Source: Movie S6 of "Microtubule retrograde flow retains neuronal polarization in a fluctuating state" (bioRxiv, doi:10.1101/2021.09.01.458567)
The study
The authors culture hippocampal neurons from embryonic mice (E16.5 to E17.5), mark small patches of microtubules in neurites with a 405 nm laser, and follow them by spinning disk imaging around the time an axon forms.

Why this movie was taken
It compares neurites with and without a marker of axon-like properties in a neuron that has no axon yet, after one day in culture. The neuron expresses tubulin (TUBB2a) fused to mEos3.2, which converts from green to red fluorescence under the laser, and caKIF5C, a constitutively active kinesin-1 motor domain, fused to Cerulean3. After a title card there are three greyscale panels: caKIF5C (left), not photoconverted tubulin (middle), photoconverted tubulin (right). Patches were converted in two neurites at 0:00; arrows in the tubulin panels stay at the conversion sites. The last frame also has two arrows in the caKIF5C panel. Images were taken every 30 s for about 10 min; the printed clock ends at 10:30 min. The scale bar is unlabelled, probably 20 µm as in the matching figure. The sequence may repeat.

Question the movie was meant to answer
What happens to the marked tubulin patches over time, and does it differ between a neurite with caKIF5C accumulation and one without?

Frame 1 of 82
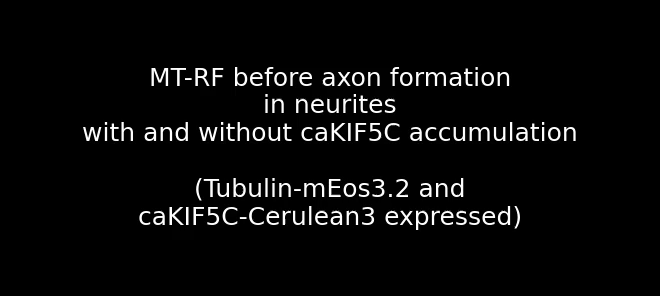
A hippocampal neuron after one day in culture has several short neurites and no axon yet, and the neurites compete until one becomes the axon. Each neurite is filled with microtubules, polymers of tubulin that support it and serve as tracks for motors. Kinesin-1 walks toward microtubule plus ends. In other work its constitutively active motor domain, which needs no cargo to switch on, gathers at the tips of one or a few neurites, often shifts between them before polarization, and then settles in the axon. caKIF5C accumulation therefore reports axon-like tracks at that moment, not a final fate.

Converted tubulin-mEos3.2 marks a patch of microtubules within a neurite. A patch that shifts as a unit would suggest that the lattice itself is moving, probably driven by motors or coupled to the cortex. Symmetric spreading and fading would point to diffusion of free tubulin or to subunit turnover, while a neurite that retracts or stretches could carry its patch along. Comparing two neurites of one cell holds the cell's overall state constant.

No cell is visible yet: the title card only names the comparison, with "MT-RF" probably meaning microtubule retrograde flow, toward the soma. Whether either patch moves remains to be seen.

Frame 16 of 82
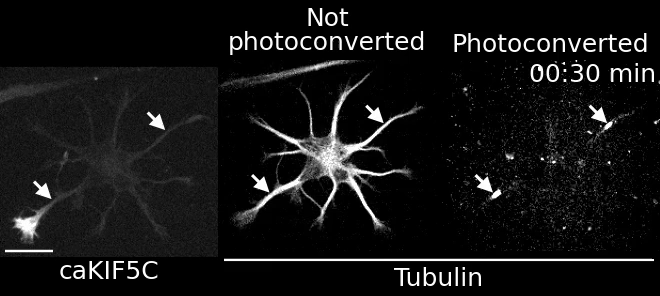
The neuron is still unpolarized, with roughly ten tubulin-filled neurites around the soma and none clearly outgrowing the rest, yet kinesin already treats one differently. caKIF5C is concentrated in the broad growth cone of a single neurite, while the marked neurite on the opposite side of the soma has almost none at its tip. Both contain plenty of tubulin, so amount of polymer alone is unlikely to explain the choice. In other work, plus-end-out orientation and stable, modified microtubules favour kinesin-1, but neither is measured here.

At 0:30 each neurite carries a compact converted patch in its shaft, still at its arrow. Free tubulin would probably spread more than 10 µm in 30 s, so the marked tubulin that remains is probably mostly polymer. The faint signal along the caKIF5C-poor neurite, beside its patch, may be freed dimers or stray conversion. Neither patch has visibly moved, so this is the baseline for flow.

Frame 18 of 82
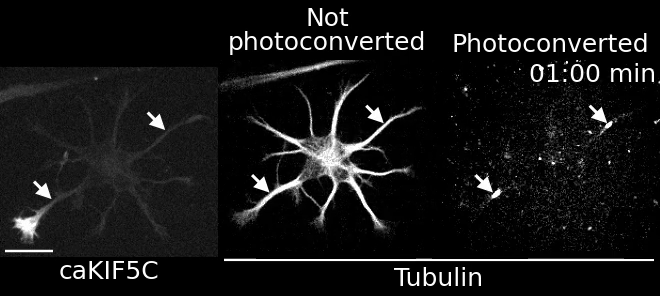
Both marked microtubule arrays hold their place over these 30 s: each converted patch stays compact and at its arrow, in the caKIF5C-rich neurite and the caKIF5C-poor one alike. Staying narrow supports the view that the marked tubulin is mostly polymer, since free dimers would have kept spreading. It does not yet rule out flow. If the scale bar is 20 µm, a lattice drifting at about 0.5 µm/min would have moved only about a quarter of a micrometre, too little to see here.

The microtubules at the neurite ends are less quiet. In the caKIF5C-rich growth cone, the tubulin outline changes slightly, with thin extensions at its base, probably microtubules probing or bending as the growth cone remodels. The shaft behind it does not visibly shorten or stretch, so any later patch movement could be read against a stable neurite. The caKIF5C picture itself does not change while tubulin does, so it is probably a single still image: it says which neurite kinesin preferred at one moment, not whether it stays there.

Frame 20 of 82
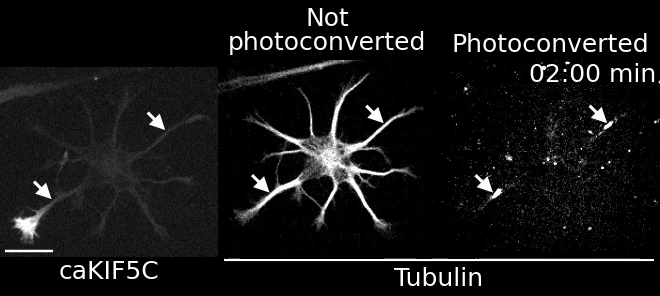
Most of the marked microtubule lattice is still in place two minutes after conversion, and the patches persist as compact segments in both neurites. Such persistence argues against rapid wholesale disassembly. The patch in the caKIF5C-rich neurite may sit a fraction of a micrometre closer to the soma, with even less displacement in the caKIF5C-poor one, but both shifts are near the limit of what can be read here. Slow retrograde flow therefore remains possible, and no difference between the neurites is established.

A faint streak of converted tubulin now trails from the caKIF5C-rich patch toward its growth cone, while the caKIF5C-poor neurite has faint signal on both sides of its patch. This is probably a minor pool of released dimers, some perhaps built into other microtubules, or a few microtubules sliding separately; the signal is too weak to decide. Neither shaft visibly shortens or lengthens.

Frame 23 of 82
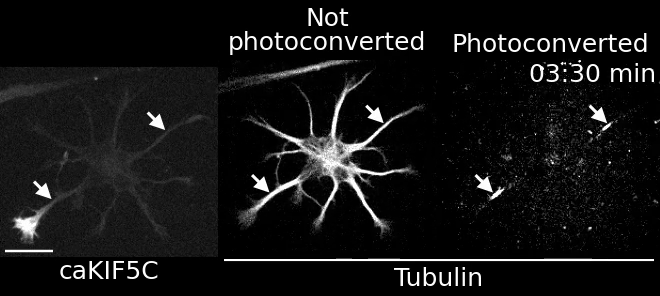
The microtubules in the caKIF5C-poor neurite have begun to slide toward the soma. Their converted patch stays one compact segment and slips about 1 µm down the shaft between 2:00 and 3:30 if the scale bar is 20 µm, roughly 0.7 µm/min, after hardly moving in the first two minutes. Over the same time the patch in the caKIF5C-rich neurite does not shift as a whole: it becomes longer, its two ends spreading apart by nearly a micrometre about a fixed centre. That weakens the earlier hint that the caKIF5C-rich patch was the one moving.

The caKIF5C-poor neurite keeps its length and course, so retraction is an unlikely cause. Sliding of the lattice, perhaps by motors such as dynein or by coupling to cortical actin, fits better than diffusion, which would spread the signal instead of shifting a compact segment. The lengthening in the caKIF5C-rich neurite suggests that some marked microtubules there slip past one another, or that freed subunits are built in nearby, while the array as a whole is held.

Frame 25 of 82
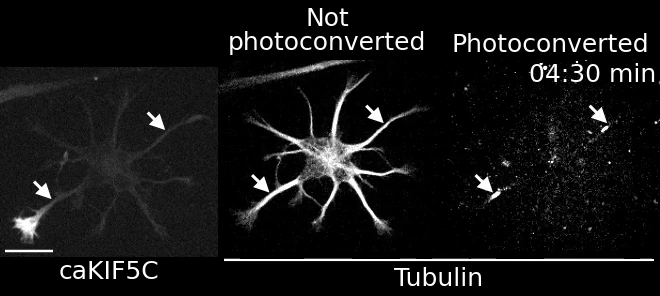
The microtubule array in the caKIF5C-poor neurite keeps sliding toward the soma: its converted patch advances by about another 0.9 µm from 3:30 to 4:30, remaining a compact segment that now clearly trails its arrow, about 2 µm from where it was converted if the scale bar is 20 µm. Because the neurite tip does not pull back, lattice transport within the shaft still explains this better than retraction.

In the caKIF5C-rich neurite, the main patch stays at its arrow, with no consistent movement toward the soma. Its soma-facing end becomes shorter or dimmer, while faint spots lie along the shaft on that side. These may be a few microtubules sliding separately or released tubulin, but they are close to background. A difference between the neurites is therefore emerging, with flow in the one lacking caKIF5C. It suggests, without proving, that microtubules are better held where kinesin accumulates; in other work kinesin-1 was retained in neurites without retrograde microtubule flow (PMC9635826).

Elsewhere, tubulin in the thin curved process beside the caKIF5C-poor neurite now reaches the neighbouring neurite near its growth cone, so a few microtubules probably span that fine process.

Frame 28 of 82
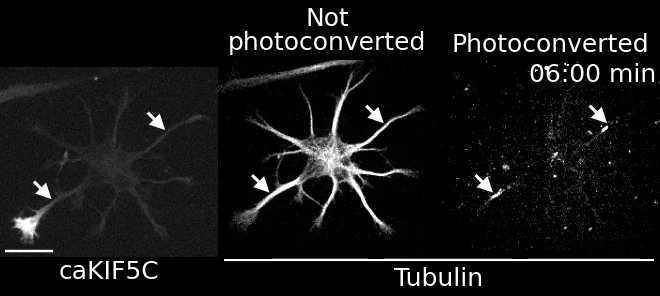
The flow in the caKIF5C-poor neurite slows sharply: its marked microtubules stay on the soma side of their arrow but gain only about 0.3 µm from 4:30 to 6:00 if the scale bar is 20 µm, against nearly a micrometre in the single minute before. The lattice is therefore not moving at one steady speed, as if whatever pulls or pushes it engages strongly for a while and then eases. The patch in the caKIF5C-rich neurite remains at its arrow while becoming thinner and dimmer. Subunit turnover, a few microtubules sliding out of the bundle, or bleaching could each explain this. The contrast between the neurites is so far one of position, not of brightness, since both patches fade.

Microtubules at neurite ends change more than those in the marked shafts. In an unmarked neurite beside the caKIF5C-poor one, a diffuse fan of tubulin at the forked tip narrows into a distinct second prong, probably as splayed microtubules bundle. Tubulin in the caKIF5C-rich growth cone also becomes slightly less splayed.

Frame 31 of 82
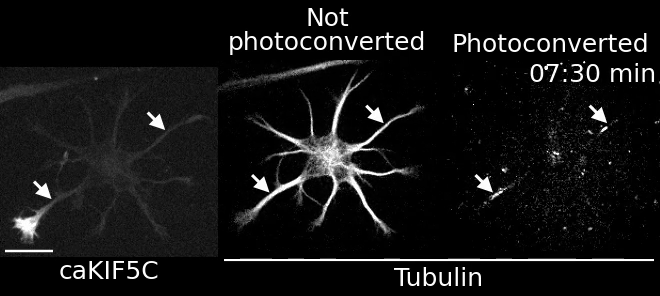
The microtubules in the caKIF5C-poor neurite creep only slightly further toward the soma, by about 0.2 µm in 90 s if the scale bar is 20 µm, while a bright speck beside the neurite keeps its place. The patch remains a compact segment. So the slow phase of flow that followed the faster slide continues, and because the neurite keeps its length, lattice sliding is still favoured over retraction.

In the caKIF5C-rich neurite, the end of the patch facing the growth cone still lies by its arrow, but the patch becomes dimmer and more beaded, and by 7:30 its marked material reaches further toward the soma, by perhaps half a micrometre. Subunit exchange or a few microtubules sliding out of the bundle could draw it out in that direction; bleaching alone would thin the patch without favouring one side. The caKIF5C-poor patch has still travelled much further, so the contrast holds, but the caKIF5C-rich array may not be completely fixed.

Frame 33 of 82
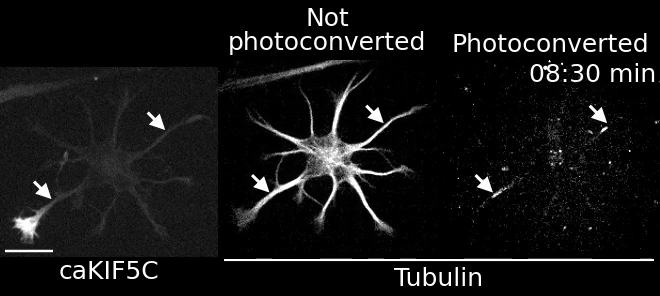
The marked microtubules in the caKIF5C-rich neurite now show a hint of moving toward the soma. From 7:30 to 8:30 marked material spreads further on the patch's soma-facing side, while its end toward the growth cone retreats by roughly half a micrometre if the scale bar is 20 µm. A few microtubules may be sliding out of the bundle, though uneven bleaching or tubulin exchange could also shift the edges of so faint a patch. caKIF5C accumulation may therefore not prevent flow, although the kinesin picture is a still and cannot show whether kinesin was there at this moment.

The caKIF5C-poor neurite's array does not measurably advance over this minute. Its compact patch keeps its offset from the arrow, consistent with slow or intermittent flow. Meanwhile tubulin at its tip sends out a thin thread about 2 µm long. A similar thread was present at 7:00 and gone by 7:30, so the tip is probing back and forth and not steadily growing, while the shaft lattice behind it does not follow.

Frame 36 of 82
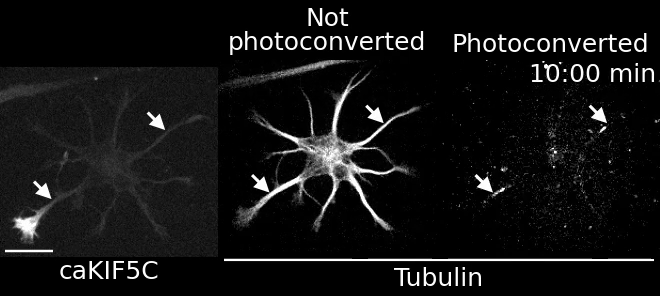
The marked microtubules in both neurites move toward the soma from 8:30 to 10:00. Measured against stationary specks, because the whole picture shifts by about half a micrometre in this interval and partly hides it, the compact patch of the caKIF5C-poor neurite gains about 0.6 µm, bringing its offset to roughly 3 µm if the scale bar is 20 µm. That averages 0.3 µm/min since conversion.

In the caKIF5C-rich neurite the bulk of the marked tubulin also shifts soma-ward by about 0.5 to 1 µm. By 10:00 its brightest piece lies on the soma side of the arrow, while a faint trace stays at the conversion site. The patch is thus drawn out more than carried along, as if some microtubules slide while others are held, perhaps by crosslinks or cortical attachment. Uneven loss of so faint a signal could exaggerate this. Flow in this neurite therefore looks smaller and later, not absent.

Beside the caKIF5C-poor neurite, two fine tubulin strands in the thin curved process merge by 10:00 into one thicker strand that joins the neighbouring neurite, probably microtubules being bundled.

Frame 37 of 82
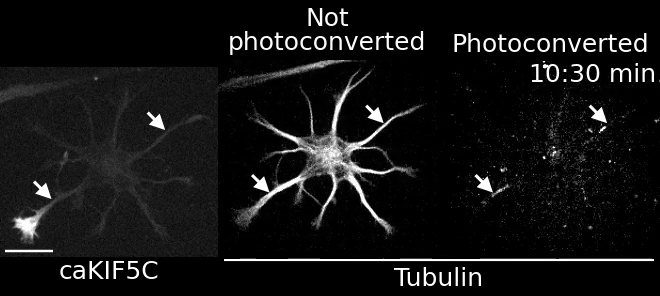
The caKIF5C-poor neurite ends the recording with its marked microtubules about 3 µm closer to the soma, if the scale bar is 20 µm, still as one short segment. The marked tubulin in the caKIF5C-rich neurite has shifted only about half as far and is drawn out from the arrow toward the soma. Over these last 30 s neither lattice measurably advances once the small shift of the whole picture is discounted. Both patches are now roughly half as bright as at the start. Stationary specks fade about as much, so bleaching may account for much of the loss in both neurites.

The tubulin-filled tip of the caKIF5C-poor neurite narrows to a fine point without net shortening, which argues again that its patch was not carried back by retraction. Retrograde flow of the lattice remains the best explanation, with the driving force untested. The caKIF5C-rich array may be better held for part of the time, which would keep microtubules in the neurite to support later growth. This one pair, with kinesin seen at a single moment, shows only an association.

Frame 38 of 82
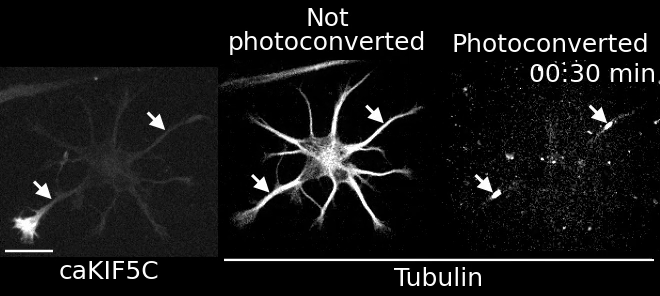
The neuron has not reversed its changes: the clock is back at 0:30, so the recording is repeating, which lets the start and end be compared directly. The microtubules marked in the caKIF5C-poor neurite begin at their arrow, whereas at 10:30 they lay about 3 µm toward the soma if the scale bar is 20 µm. That averages roughly 0.3 µm/min, but most of the distance was covered between 2:00 and 4:30. The neurite was about as long at the end as at the start, supporting lattice flow over retraction.

In the caKIF5C-rich neurite, the short bright patch of the start became thin and drawn out, with its bulk about 1.5 µm closer to the soma by the end and a faint remainder at the arrow. Both patches lost about half their signal, so fading does not distinguish the neurites; how far and when the tubulin moved does.

Tubulin differs at several neurite tips between these times, yet the caKIF5C panel is identical, confirming that it shows kinesin's preference at one moment only.

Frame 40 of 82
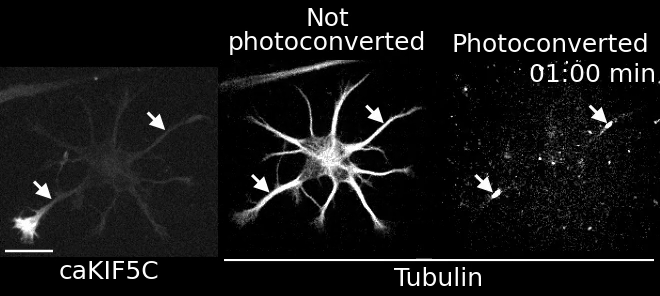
The replay again shows the marked microtubules holding still from 0:30 to 1:00: both patches stay compact and at their arrows. Even at the first-pass average of roughly 0.3 µm/min in the caKIF5C-poor neurite, its lattice would shift only about 0.15 µm in 30 s, so stillness here says nothing about whether the two neurites differ.

The faint converted signal beyond the caKIF5C-poor patch, toward the tip, looks weaker by 1:00 while the patch itself persists. That would suit a small pool of freed dimers dispersing away from stable polymer, although the signal is near background.

Microtubules at the neurite ends rearrange faster than the shaft lattice moves. Thin tubulin extensions appear at the base of the caKIF5C-rich growth cone, and the tubulin in an unmarked neurite's tip changes its splay. Probably dynamic or bending microtubules explore the tips while bundled ones hold the shafts.

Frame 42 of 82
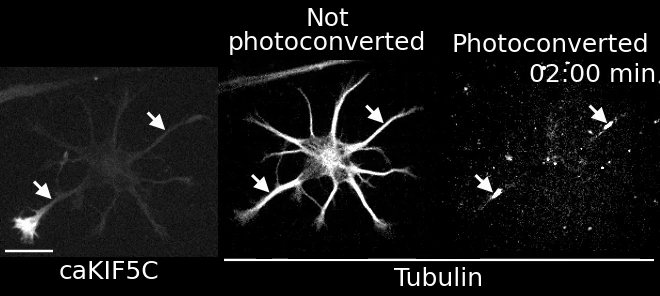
The marked microtubule lattice stays almost put from 1:00 to 2:00 in both neurites. The caKIF5C-poor patch moves by only about 0.1 µm, less than the third of a micrometre that its average speed of about 0.3 µm/min would give, so its flow has probably not yet picked up. A soma-ward shift of the caKIF5C-rich patch, about 0.2 µm at most, is equally close to the reading limit.

Faint converted signal reappears on both sides of the caKIF5C-poor patch at 1:30, which weakens my last suggestion that freed dimers were dispersing; that signal simply hovers near background. Some tubulin may still be exchanging out of the patch, but its compact core shows that most remains in polymer.

Tubulin reorganizes faster outside the marked shafts. The side extension at the base of the caKIF5C-rich growth cone is largely lost by 2:00, while tubulin reaches farther along a thin, curved process beside the caKIF5C-poor neurite. Probably microtubules bend, shrink or enter these fine processes, so peripheral remodelling need not move the bundled shaft lattice.

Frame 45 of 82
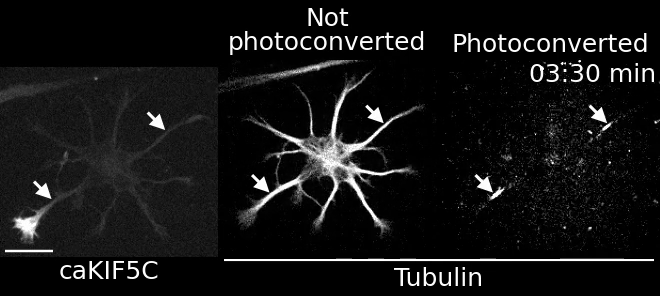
The microtubule array in the caKIF5C-poor neurite starts its slide toward the soma between 2:00 and 3:30. Its compact patch slips past its arrow by about 1 µm if the scale bar is 20 µm, roughly 0.7 µm/min, more than twice the average over the whole recording and much faster than in the preceding 90 s. So the flow switches from nearly still to brisk within a minute or so, as if motors or a cortical link engage the lattice. The neurite does not shorten, so sliding of the lattice still fits better than retraction.

In the caKIF5C-rich neurite, the patch stays centred at its site but becomes longer, thinner and streakier. Some marked tubulin is probably being redistributed within a bundle that is otherwise held in place, though bleaching could contribute to its thinning. Flow thus begins in one neurite without a matching shift in the other, which points to local control.

Beside the caKIF5C-poor neurite, an unmarked one gains a fan of tubulin at its tip by 3:00, next to its main bundle. Microtubules are probably splaying into a widened growth cone there, the start of the second prong noted later in the first pass.

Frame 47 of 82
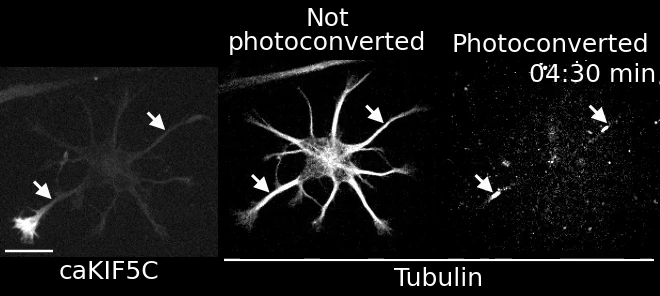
The microtubules in the caKIF5C-poor neurite continue their fast slide toward the soma. Their compact patch slips clear of its arrow by about 0.9 µm more from 3:30 to 4:30 if the scale bar is 20 µm, while a bright speck beside the neurite does not move, so drift of the whole image is unlikely. That is about three times the average of 0.3 µm/min, so the flow is probably episodic, as if motors or cortical coupling engage and release the lattice. The patch also shortens, mostly at its tip-facing end, so signal loss may exaggerate the step, but its soma-facing end advances too. The neurite does not shorten.

In the caKIF5C-rich neurite, the patch's growth-cone end holds its place while its soma-facing part breaks into faint beads along the shaft. No compact segment shifts toward the soma. Local subunit exchange or a few sliding microtubules could explain the beads, leaving most of the core apparently held.

The thin curved process beside the caKIF5C-poor neurite reaches the neighbouring neurite by 4:30, its fine tubulin strand spanning the gap. Microtubules have probably grown or slid into it.

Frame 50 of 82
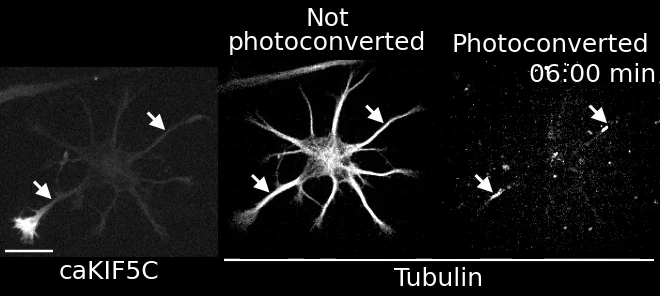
The marked microtubules in the caKIF5C-poor neurite slow down after their fast slide: from 4:30 to 6:00 their compact patch gains only about 0.3 µm if the scale bar is 20 µm, or 0.2 µm/min, against about 0.9 µm/min in the minute before. A drop of this size is larger than the reading error, so it supports flow that comes in episodes. In the caKIF5C-rich neurite the patch thins at its arrow without a clear shift. Turnover or bleaching would lower the signal this way while the remaining polymer stays in place.

Microtubules rearrange faster in the forked, unmarked neurite beside the caKIF5C-poor one. The tubulin fan narrows by 5:00 and forms a distinct second prong by 6:00, while the first prong persists. Splayed microtubules are probably being gathered into a bundle, perhaps by crosslinking proteins and by shrinkage of stray ones. A small side extension on its shaft is also clear by 5:30, so such remodelling is not confined to the tip.

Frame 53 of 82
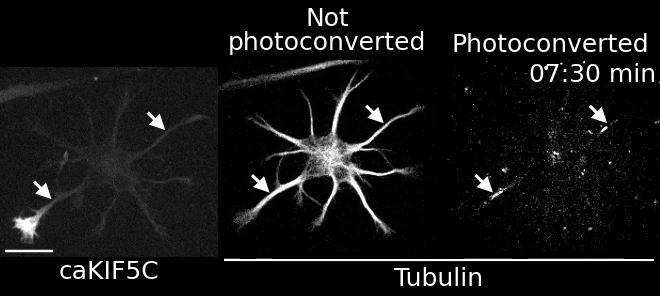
The microtubules in the caKIF5C-poor neurite creep a little closer to the soma while staying together as one compact segment. The patch slips by about 0.2 µm in 90 s if the scale bar is 20 µm, with a bright speck beside the neurite keeping its place. This continues the slow phase that followed the fast slide, so the lattice is still loosely coupled to whatever drives it, or driven weakly. The neurite does not shorten, which again points to the lattice sliding within it.

In the caKIF5C-rich neurite, the end of the marked bundle facing the growth cone stays by its arrow, while its thin, beaded soma-facing part extends by roughly half a micrometre between 7:00 and 7:30. The faint streak beyond it shortens and lengthens between time points. Subunit exchange or a few loose microtubules could produce this, so most of the surviving polymer is probably still held, but this is the first consistent sign of a soma-ward shift in this neurite.

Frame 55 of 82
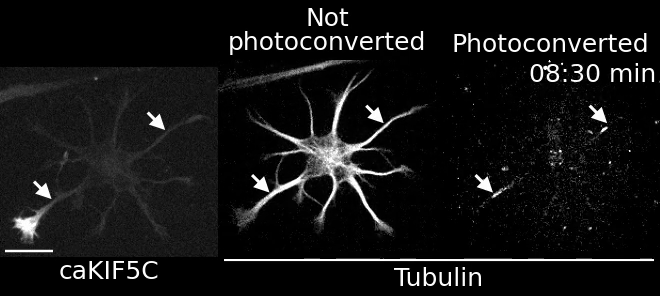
The microtubules at the tip of the caKIF5C-poor neurite probe outward while the bundle behind them stays put. Between 7:30 and 8:00 the blunt tubulin-filled tip sends out a thin thread perhaps 2 µm long if the scale bar is 20 µm, and it remains at 8:30. It reaches no farther than threads seen at 4:30 and 7:00, which withdrew, so this is probably back-and-forth exploration by a few microtubules and not lasting growth. The marked patch moves by only about 0.1 µm over this minute. Tip and shaft microtubules evidently move independently, so the patch's earlier drift was not simply the tip pulling back.

In the caKIF5C-rich neurite, the patch's growth-cone end draws back by about half a micrometre and its soma-facing part becomes thin and streaky, with the streak reaching slightly further. Some microtubules may slide soma-ward there. The streak existed earlier and the signal is faint, so uneven tubulin exchange or bleaching remains possible.

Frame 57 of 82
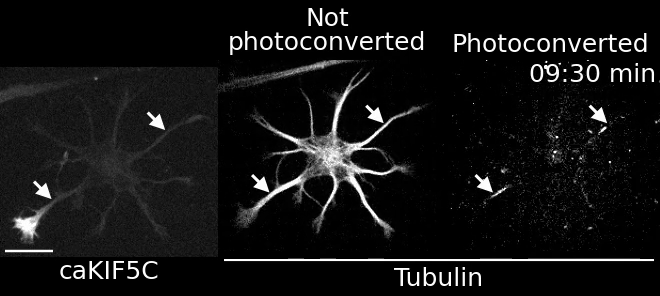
The marked microtubules in both neurites shift toward the soma from 8:30 to 9:30, by roughly half a micrometre or slightly more if the scale bar is 20 µm. In the caKIF5C-poor neurite the patch stays together and adds this to its accumulated offset, so its flow picks up after the slow phase. In the caKIF5C-rich neurite the far end of the faint soma-side streak fades, but the brighter part of the patch lies closer to the soma by 9:30, while some marked tubulin remains at the arrow. Part of that array is probably sliding past a part that is held, although loss of signal at the edges could exaggerate the shift.

Tubulin at unmarked tips changes faster. In the neurite opposite the caKIF5C-poor one, two thin strands at the tip splay into a broader fan by 9:30. In the thin curved process beside the caKIF5C-poor neurite, two fine strands run side by side to the neighbouring neurite from 9:00. Microtubules there are probably spreading and bundling reversibly, while the shafts behind them keep their course.

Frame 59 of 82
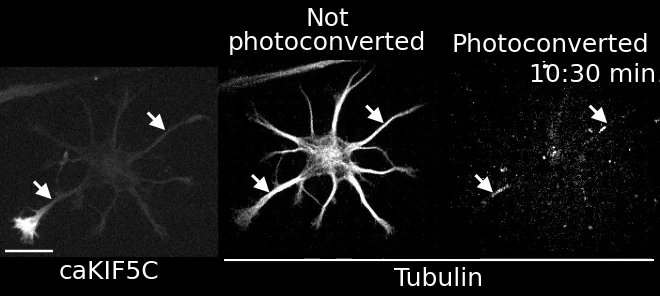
The marked lattice in the caKIF5C-poor neurite finishes this pass about 3 µm closer to the soma, if the scale bar is 20 µm, adding perhaps 0.2 µm from 9:30 to 10:30, close to the reading limit. The remaining segment dims but holds together. That neurite's tubulin tip narrows to a finer point with little or no net extension. The shaft still does not shorten, which keeps retraction unlikely.

In the caKIF5C-rich neurite the marked tubulin runs from the arrow toward the soma as a thin, beaded line, its bulk about 1.5 µm soma-ward of where it began, with no measurable advance in this last minute. The array is drawn out and not carried as a block, so slow sliding of some microtubules past others fits better than bleaching, though uneven turnover could contribute. I would call this array less mobile and later to move, not stationary. One pair, with kinesin imaged once, shows only an association between caKIF5C accumulation and reduced flow.

The two strands of the curved process merge by 10:00 into one thicker strand that meets the neighbouring neurite, probably as microtubules zip into a bundle.

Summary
In this unpolarized hippocampal neuron, microtubules fill all the neurites, yet kinesin-1 tracks are not equivalent: caKIF5C is concentrated in one growth cone and nearly absent from the opposite marked neurite. The caKIF5C panel is a single still image, so it shows this preference at one moment only.

At 0:30 both converted patches are compact and at their arrows, probably mostly polymer. In the caKIF5C-poor neurite the marked lattice hardly moves until 2:00, slides about 2 µm toward the soma by 4:30 (0.7 to 0.9 µm/min), then slows to about 0.2 µm/min and moves on again after 8:30. It ends about 3 µm from its arrow if the scale bar is 20 µm, an average of 0.3 µm/min. The patch stays one segment and the neurite does not shorten, so sliding of the lattice fits better than diffusion or retraction. In the caKIF5C-rich neurite, the patch lengthens and thins but stays centred at its site for about 7 min. Its bulk then shifts about 1.5 µm soma-ward while some marked tubulin stays at the arrow. Both patches lose about half their signal, as do stationary specks, so fading does not distinguish them. Tubulin at several neurite tips rearranges faster than either shaft. The replays add no independent data.

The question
Marked microtubules shift toward the soma in both neurites, consistent with microtubule retrograde flow. They do so earlier, further and more as a block in the neurite without caKIF5C accumulation. In the one with caKIF5C they are held for several minutes and then drawn out soma-ward, so flow there is reduced and delayed but not absent. Having axon-like tracks does not lastingly stop flow in this neurite. Frames 16, 25, 31 and 37 (0:30, 4:30, 7:30 and 10:30) show this best; later frames repeat them. In other work kinesin-1 left neurites with retrograde flow and was retained in those without it (PMC9635826). Here the kinesin image cannot show whether kinesin was still present when the caKIF5C-rich array began to shift. One pair of neurites and a faint late signal show an association, not that kinesin slows flow or that slower flow attracts kinesin.

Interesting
1. Flow in the caKIF5C-poor neurite comes in phases: almost none, then up to 0.9 µm/min, then slow again, while the other neurite does not shift during the fast phase. Its driver is probably engaged locally and intermittently. I am fairly sure of the phases, not of the cause. Several patches per neurite, with myosin II or dynein inhibited, would test it.

2. The caKIF5C-rich patch holds for about 7 min and is then drawn out, one part sliding and another staying. Partial crosslinking of the bundle could do this. My confidence is moderate, because the signal is faint by then. Repeated caKIF5C images during the recording, with many neurites, would show whether flow starts as kinesin leaves.

3. Away from the marked shafts, an unmarked neurite gathers a tubulin fan into a second prong by 6:00, and a thin curved process spans to a neighbouring neurite by 4:30, its two strands merging by 10:00. Splayed microtubules are probably being bundled. The changes are clear, the mechanism a guess. Actin and EB3 imaging, with depletion of candidate crosslinkers, could test it.

